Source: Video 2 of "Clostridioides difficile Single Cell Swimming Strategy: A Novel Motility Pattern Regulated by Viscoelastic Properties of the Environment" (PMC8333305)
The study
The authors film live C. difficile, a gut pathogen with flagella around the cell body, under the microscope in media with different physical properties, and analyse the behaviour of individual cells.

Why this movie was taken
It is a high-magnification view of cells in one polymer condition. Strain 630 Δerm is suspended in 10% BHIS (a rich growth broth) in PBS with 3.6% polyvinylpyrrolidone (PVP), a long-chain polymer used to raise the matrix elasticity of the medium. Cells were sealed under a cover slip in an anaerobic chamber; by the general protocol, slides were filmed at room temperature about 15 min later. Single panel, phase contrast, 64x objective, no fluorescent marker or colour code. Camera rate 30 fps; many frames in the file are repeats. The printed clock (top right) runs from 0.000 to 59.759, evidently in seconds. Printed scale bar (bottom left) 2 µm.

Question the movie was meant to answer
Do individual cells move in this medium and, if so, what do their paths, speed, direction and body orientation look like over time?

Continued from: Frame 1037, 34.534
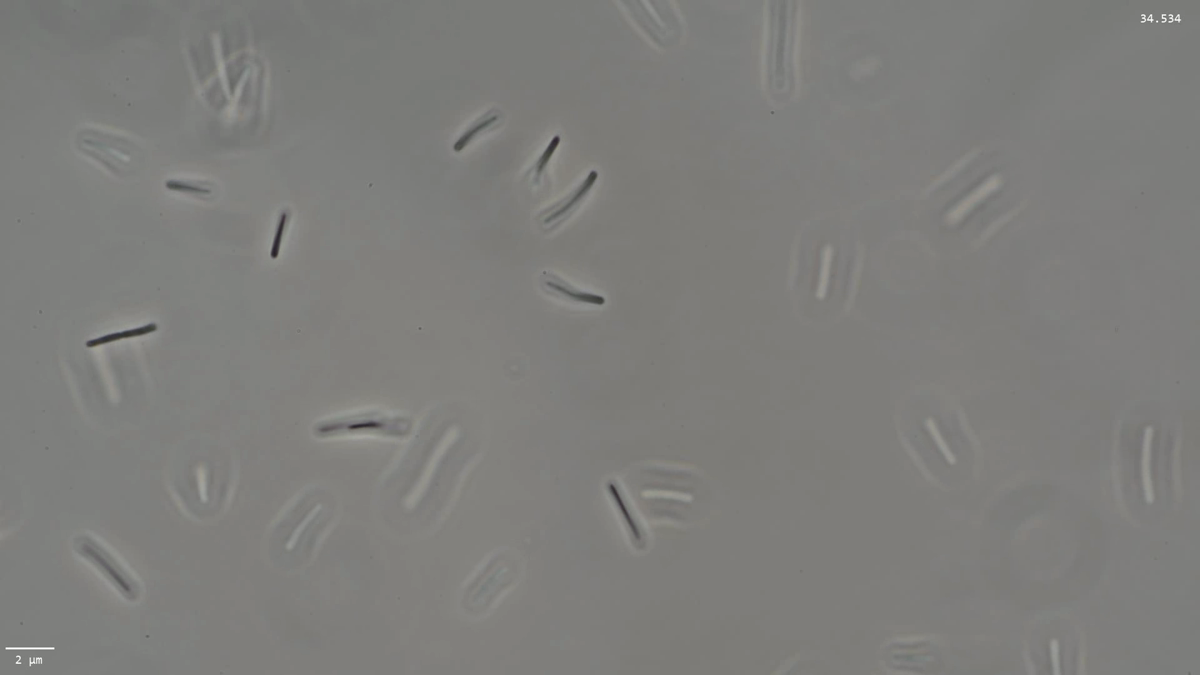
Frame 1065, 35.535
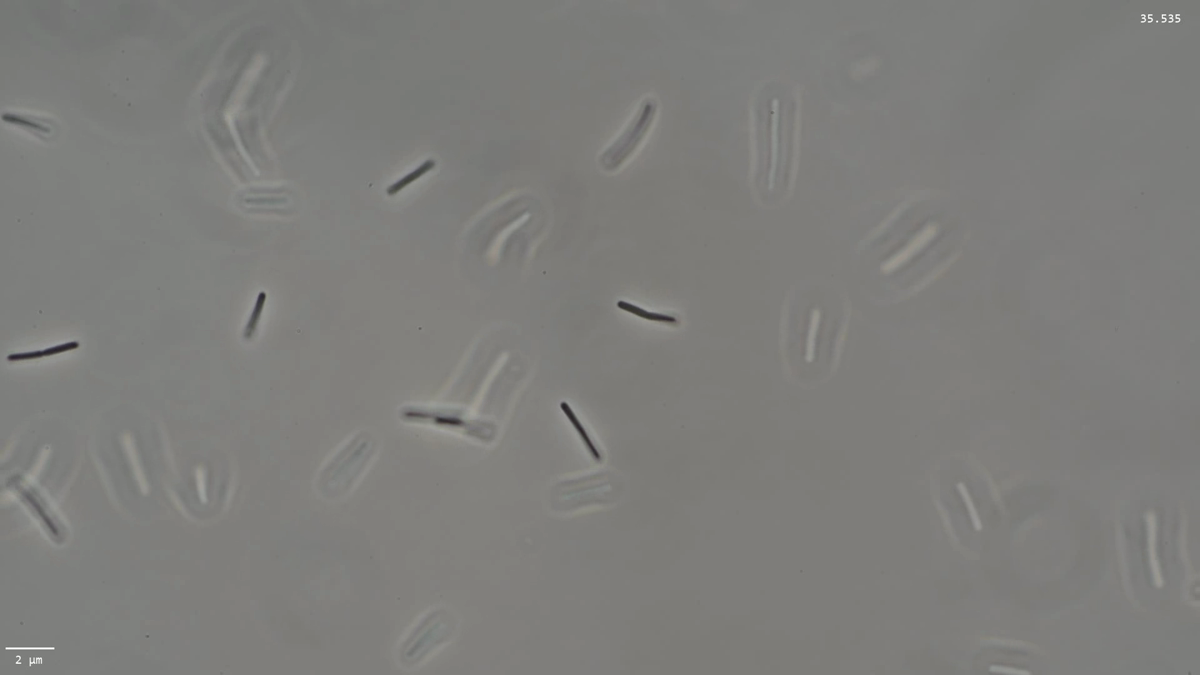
The bent swimmer in mid-field now gives the best estimate of body rotation: its kink straightens, flips to the opposite side after about 0.5 s and returns by about 1 s, while the cell advances roughly 3.2 µm. The bend passes smoothly from one side to the other and back, and its full return favours rolling at about one turn per second over hinge-like flexing, presumably as counter-rotation to the flagella.

The overlapping two-body swimmer keeps curving the way it did before, by a further 15–20°, at about 3.6 µm/s. It is now well clear of the non-advancing rod, so lasting asymmetry in its thrust or drag is likelier than a contact effect. A large rod crosses its front at another depth without visibly deflecting.

Other cells swim at roughly 3–4 µm/s with no evident reversal. One pitches out of focus leading end first while a neighbour passes it the opposite way. The non-advancing rod keeps its place and tilt, so there is still no sign of bulk flow.

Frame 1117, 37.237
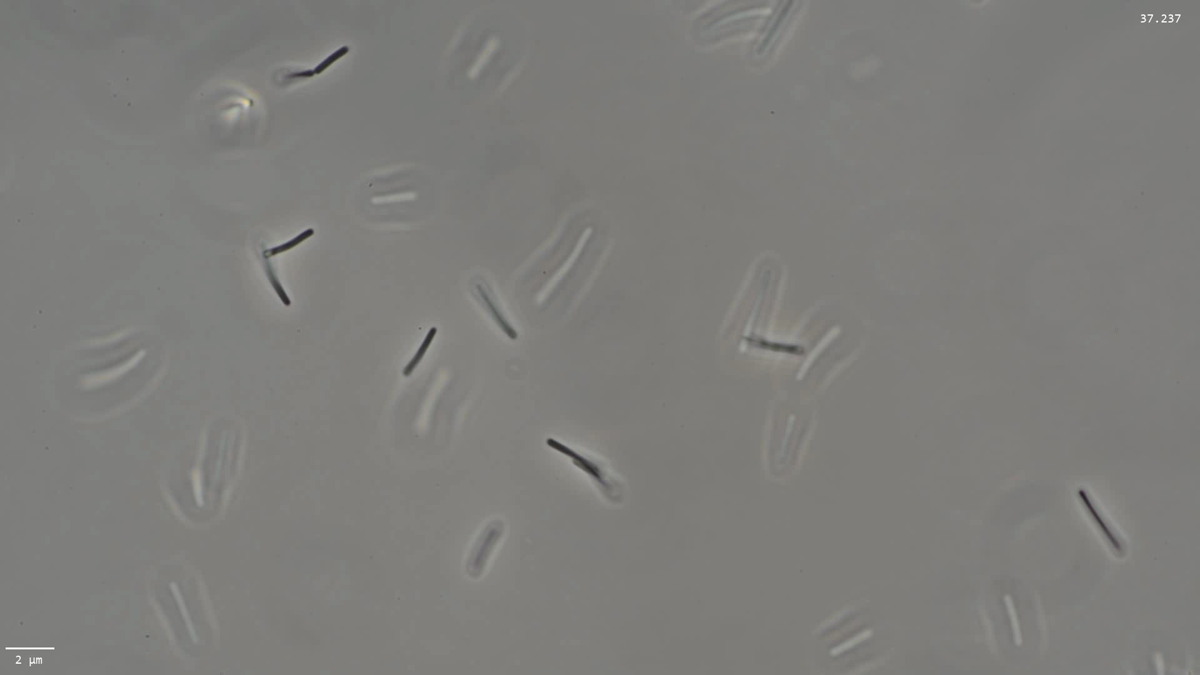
Curved swimming is not limited to the two-body cell. A short single rod turns its heading steadily by about 50° in 1.7 s while its body follows the path at roughly 3 µm/s and passes through focus. The two-body swimmer bends another 20–25° at about 3.5 µm/s, in the opposite sense. Opposite curves fit off-axis thrust peculiar to each cell better than drag near one shared glass surface, although opposite walls or an early brush with a neighbour could contribute.

The tethered cell swings from upright through crosswise to nearly end-on without leaving its spot, while a swimmer that briefly formed a V with it carries on, its leading end sharpening first. The non-advancing rod keeps its tilt as another swimmer overlaps it.

The mid-field bent cell's kink straightens, inverts and returns over about 1.4 s, again supporting body roll but slower than my estimate of one turn per second. Most others run straight at 3–4 µm/s, without visible reversal.

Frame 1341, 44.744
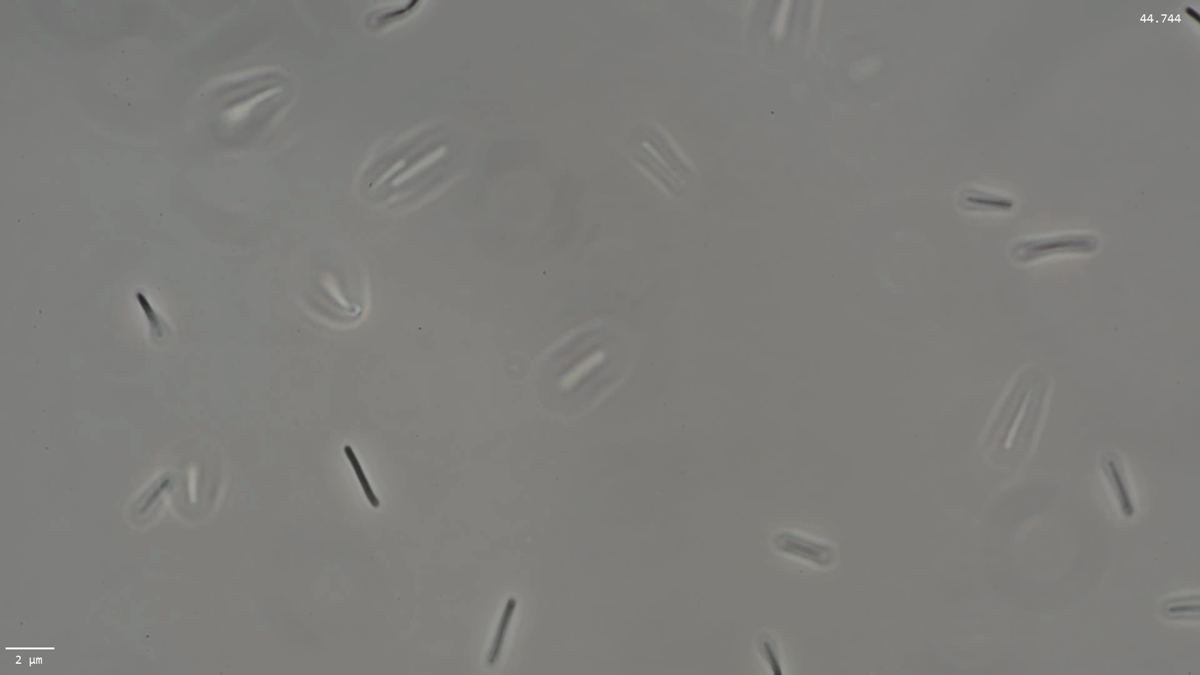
The flagella keep delivering remarkably constant thrust: one rod swims about 20 µm in 6.3 s on a nearly straight line, covering almost equal distances in each 1.2–1.3 s step at about 3.1 µm/s, while passing from sharp to haloed as it changes depth. Another follows a different straight course at nearly the same speed, and a third at about 3.8 µm/s. Motor output and drag thus stay balanced for many body lengths, with no visible reversal.

What appears to be the two-body swimmer turns roughly another 60° in 2.5 s at about 3.2 µm/s before leaving view. Such persistent curvature without slowing further favours a built-in thrust or drag asymmetry over a contact effect. From about 41 s a bowed rod instead curves through depth: it noses down to end-on, comes into focus lying flat, then pitches again without leaving the neighbourhood, so its path is probably a tight loop or helix. The two rods that formed a V separate and continue on distinct courses, so they were not joined.

The tethered cell twice repeats its sequence of leaning one way, upright and leaning the other way, about every 4 s. Its pose changes smoothly throughout, so this slow cycle is real and probably motor-driven. The rod below it stays in place despite several passers-by.

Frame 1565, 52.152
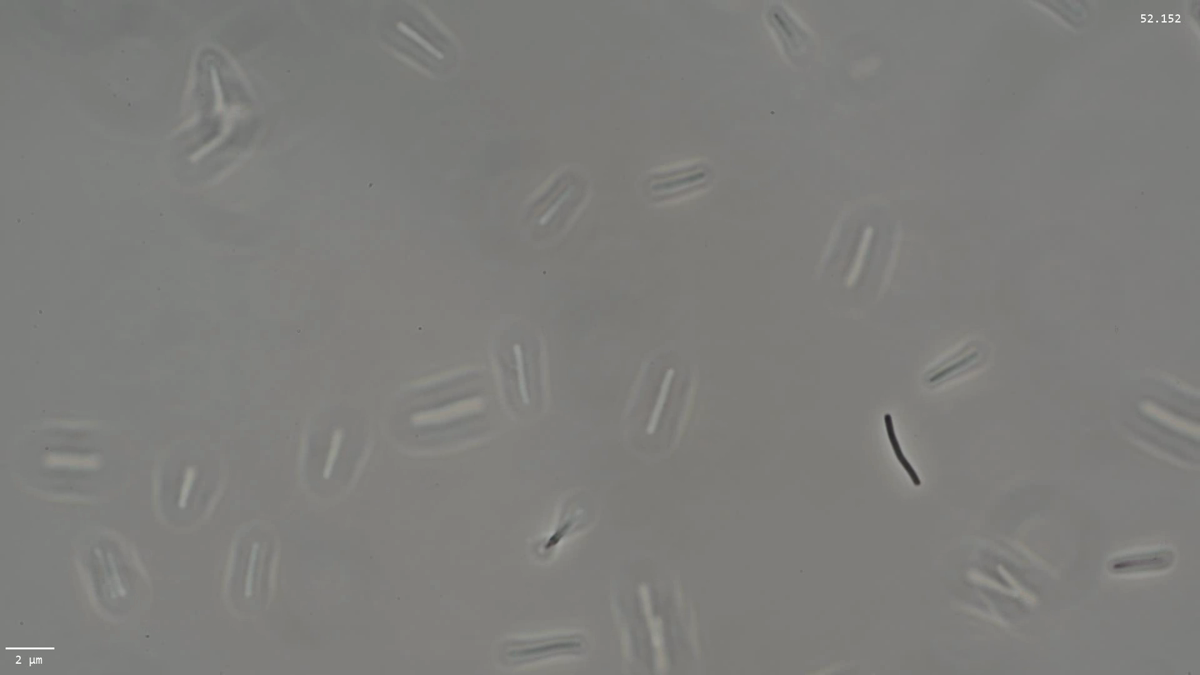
The flagella hold thrust across long runs that change depth. One rod swims about 26 µm in 7.4 s, near 3.6 µm/s, on a gently bending path, going from sharp to haloed as it leaves the focal plane. A bowed cell comes into focus at about 3.8 µm/s, its steady course showing that body curvature alone need not bend a path. The looping bowed rod differs: it swings its axis through about half a turn, passes end-on again, then flattens into focus and swims away by about 48 s, so it was free, not tethered.

A cell of two end-to-end bodies, perhaps a different one from before, turns about 50–60° at roughly 3.5 µm/s, while a single rod passes its rear undeflected at 3 µm/s. It then crosses two single swimmers in mid-field, tilts, and goes on its way. One of those singles swims in at about 3 µm/s, then stops advancing near 51.6 s and tips toward end-on. It may be pitching steeply, hindered or newly attached; a motor stop is unproven.

The tethered cell stays in place but its 4-s cycle breaks down: its free end lingers on one side for seconds at a time, so the turning has become irregular or weaker. The rod below it holds position, though its tilt shifts slightly, suggesting some play in its attachment.

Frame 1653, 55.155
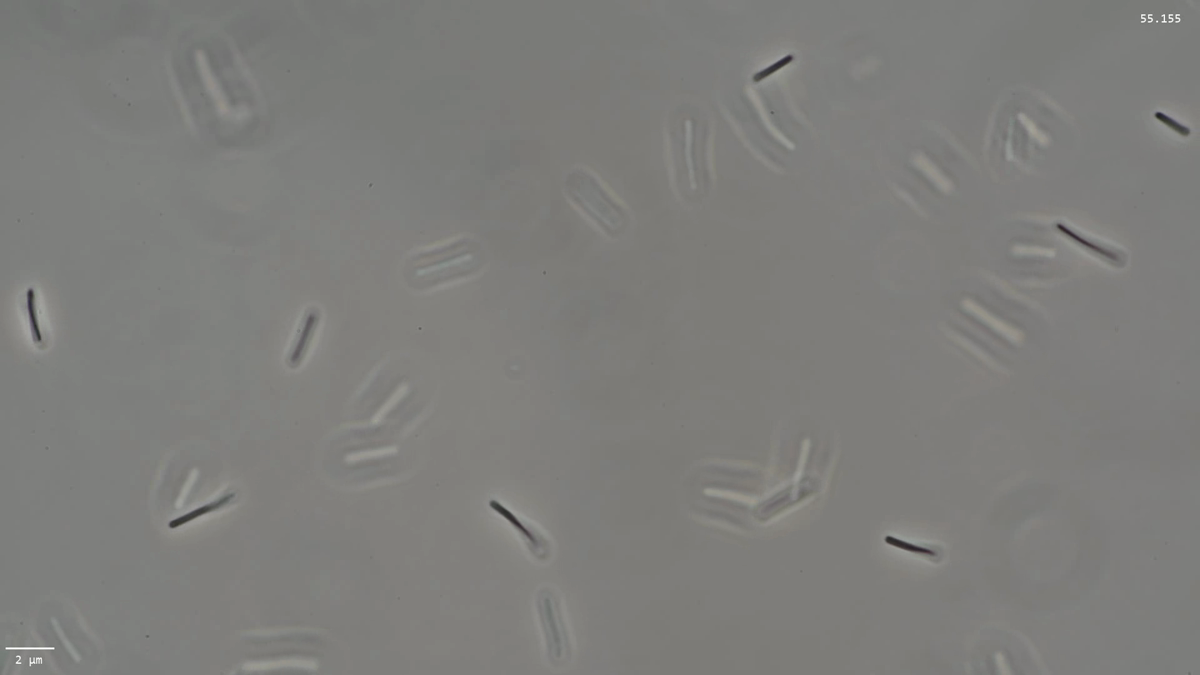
The flagella keep nearly uniform thrust through crowded traffic. One out-of-focus rod covers about 12 µm in 3 s, near 4 µm/s, in almost equal steps while passing over the non-advancing rod and then close to another swimmer, and neither encounter bends its path. The non-advancing rod's tilt shifts by roughly 15° during the pass and stays shifted, so contact or local flow probably nudged a loosely anchored cell.

Near mid-field, the poorly advancing cell tips through end-on and then lies nearly flat. It stays near focus throughout, arguing against a sustained vertical run and favouring hindrance or one-pole contact. Another rod crosses it at about 3.5 µm/s; its final sideways shift could be pivoting or the start of release.

The swimmer overlapping the tethered cell leaves, after which that cell holds one lean for about 1.5 s, further evidence of irregular pivoting. A side-by-side pair, at 3.7 µm/s, changes from two outlines to nearly one as it enters focus, again consistent with rolling.

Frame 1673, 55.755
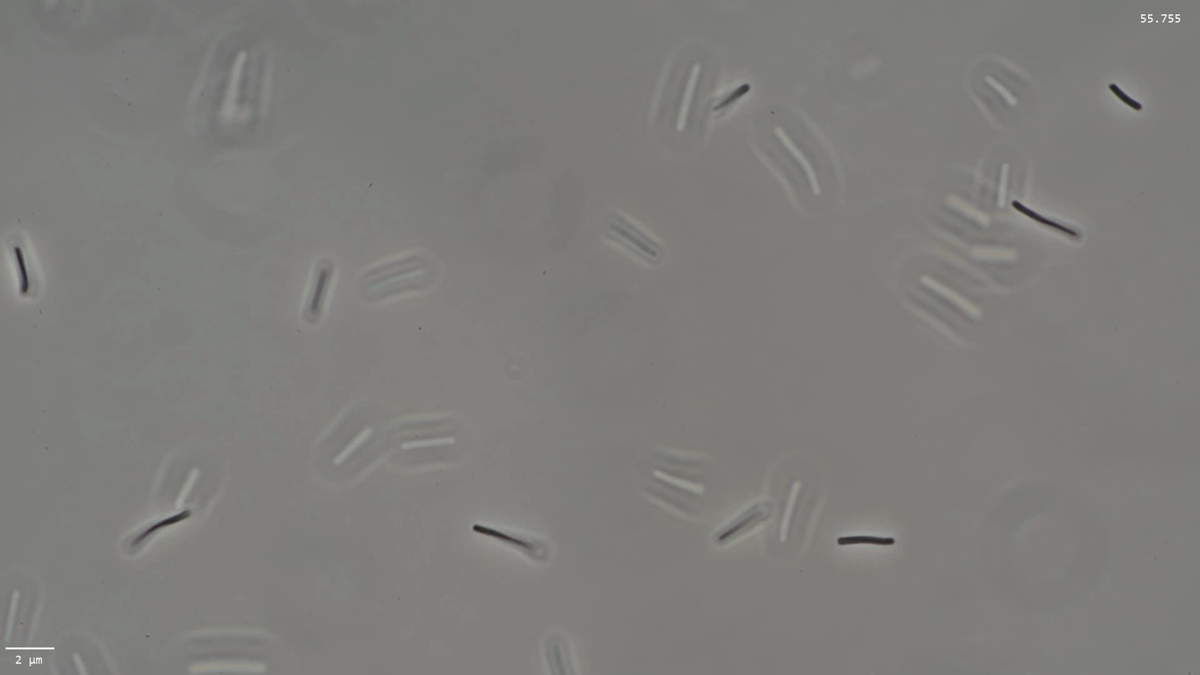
Two cells now pivot on one end while their neighbours swim freely. The poorly advancing mid-field rod keeps its blurred, deeper pole in place as its sharp pole sweeps about 25°, so its earlier sideways shift was probably pivoting, not release. The tethered cell swings smoothly by roughly 35° about its lower end, from one lean through upright to the other. The sweep, probably driven by its own motors against drag, follows a long hold, so turning has resumed but no longer keeps its earlier regular 4-s rhythm.

Swimmers hold about 3–4 µm/s without visible reversal. One changes from a single outline to two crossed bodies and back, as expected if a paired cell rolls half a turn in 0.6 s. A long rod passes the non-advancing cell while its leading end blurs and its rear sharpens, so it wobbles in pitch; the non-advancing cell keeps its place and tilt. Two rods cross head-on without deflecting, and an overlapping trio disperses, so those overlaps were transient.

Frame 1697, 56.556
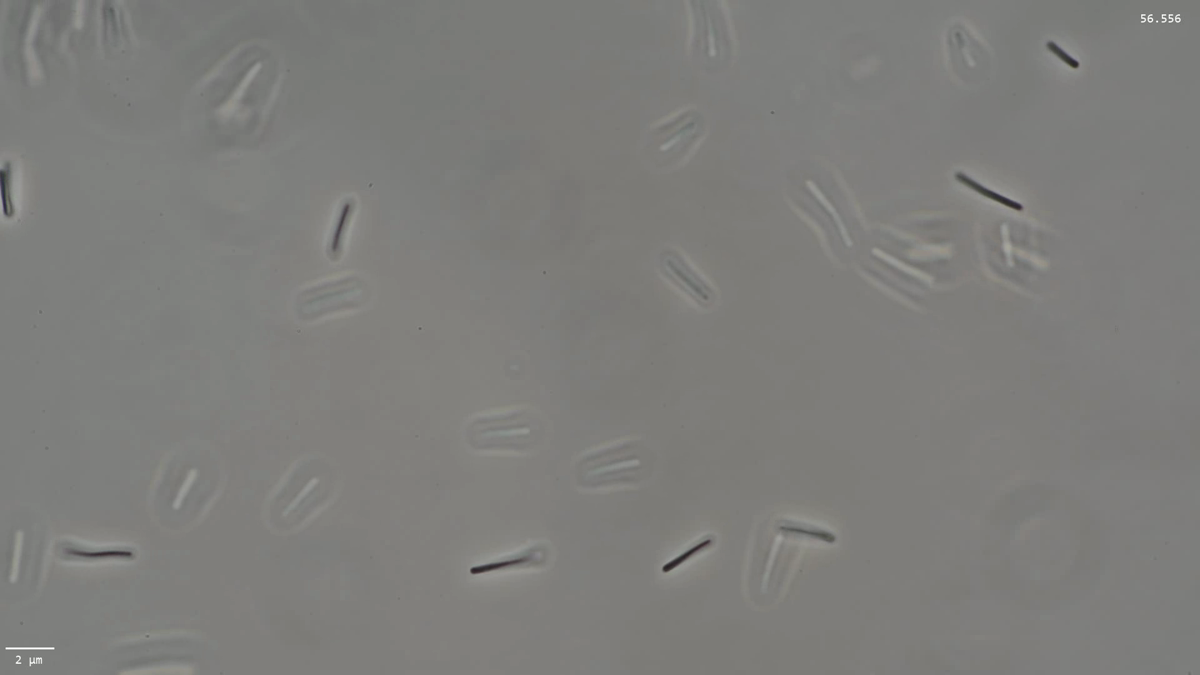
The flagella can turn a cell while still driving it, and two swimmers now curve without stopping. The long rod leaving the non-advancing cell swings its axis by about 30° in 0.8 s while travelling at about 3.4 µm/s, and its path levels with its body, so this is a real turn. A smaller rod near the mid-field pivoting cell turns about 30° in the opposite sense at roughly 3.6 µm/s. Off-axis thrust peculiar to each cell fits both, though the first had just brushed past a neighbour, and part of each swing may be wobble.

The pivoting cell sweeps another 30° the same way about its blurred pole, firming up one-pole attachment. The tethered cell leans 15–20° further, then slows, so its pivoting remains uneven. The non-advancing rod keeps its tilt.

One swimmer opens from one outline into two bodies and seems to close again before leaving view, suggesting another rolling pair. Others run straight at 3–4 µm/s without visible reversal.

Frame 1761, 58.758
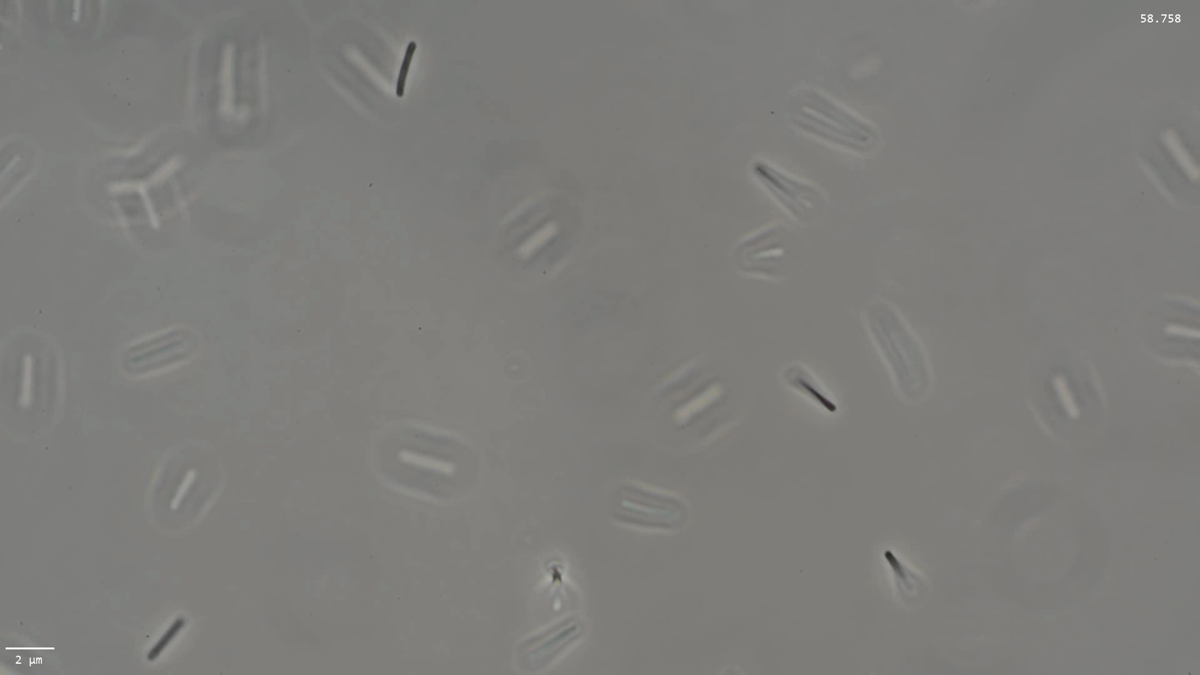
Flagellar thrust now carries several cells through turns without stopping them. Two rods near mid-field pass about 2 µm apart in opposite directions at roughly 3.5 µm/s; each then swings its axis by 25–30°, and its path begins to bend the same way. They turn in opposite senses, whereas a simple mutual flow would tend to rotate both alike, so off-axis thrust peculiar to each is probably involved. Near the tethered cell, a kinked swimmer curves by nearly a right angle at about 4 µm/s. It ends across another cell, giving a Y in projection, not evidence of branching.

The mid-field pivoting cell sweeps another 50–60° about its blurred pole, then tips almost end-on, so it probably traces a cone under its own motors. The tethered cell rights itself within about 0.7 s, then stays upright for 1.5 s, confirming uneven pivoting. The non-advancing rod holds its tilt. Other cells run nearly straight at about 3 µm/s, one yawing by 10–15°, without visible reversal.

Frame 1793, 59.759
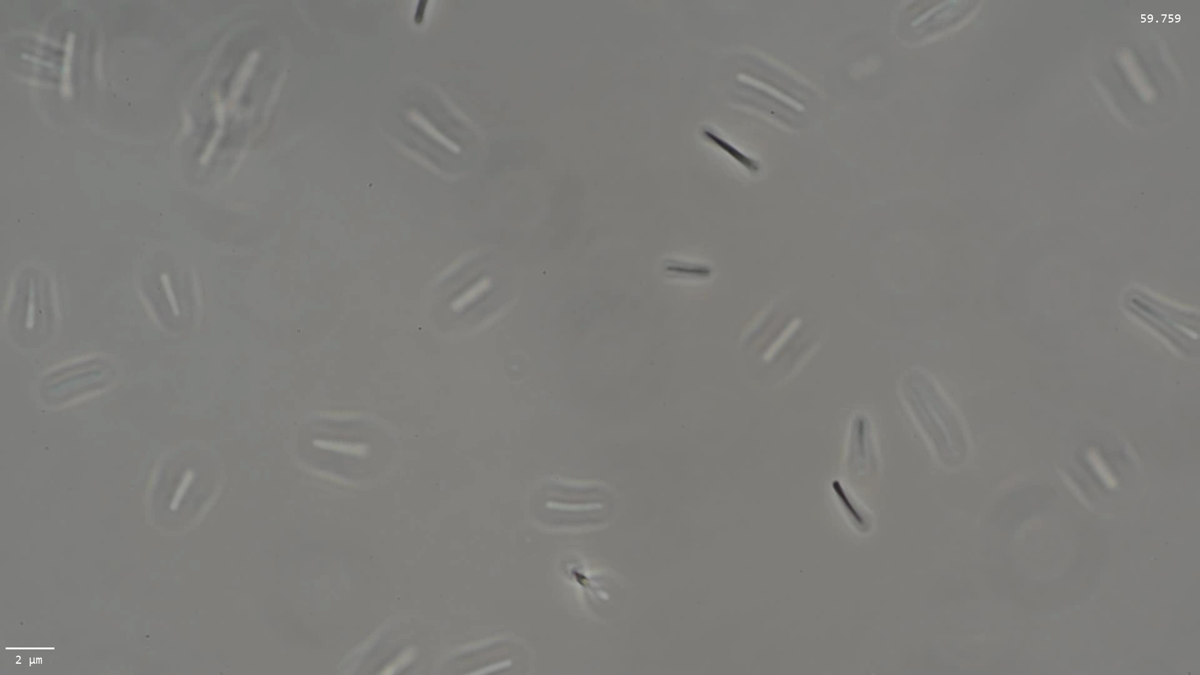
Flagellar thrust is still steering as well as driving. One mid-field rod swings its axis by about 45° in 1 s while travelling 3 µm, and its leading pole blurs as it pitches out of focus. Its turn begins well before an oncoming swimmer comes close, so contact did not start it; off-axis thrust probably did. A smaller rod turns about 25° as it levels into focus at a similar speed.

The Y resolves into separate cells. One rod swims off at about 3.6 µm/s, while the kinked swimmer moves across the tethered cell, which leans by about 25°; contact, flow or its own motors could cause this.

The near-end-on cell, probably my mid-field pivoting cell, tips oblique, but both visible ends shift, so its blurred pole is not firmly fixed as I proposed. Steep swimming or a loose tether fits better.

The non-advancing rod holds position. Most others finish the movie swimming at 3–4 µm/s without visible reversal; PVP's contribution remains untested without a control.

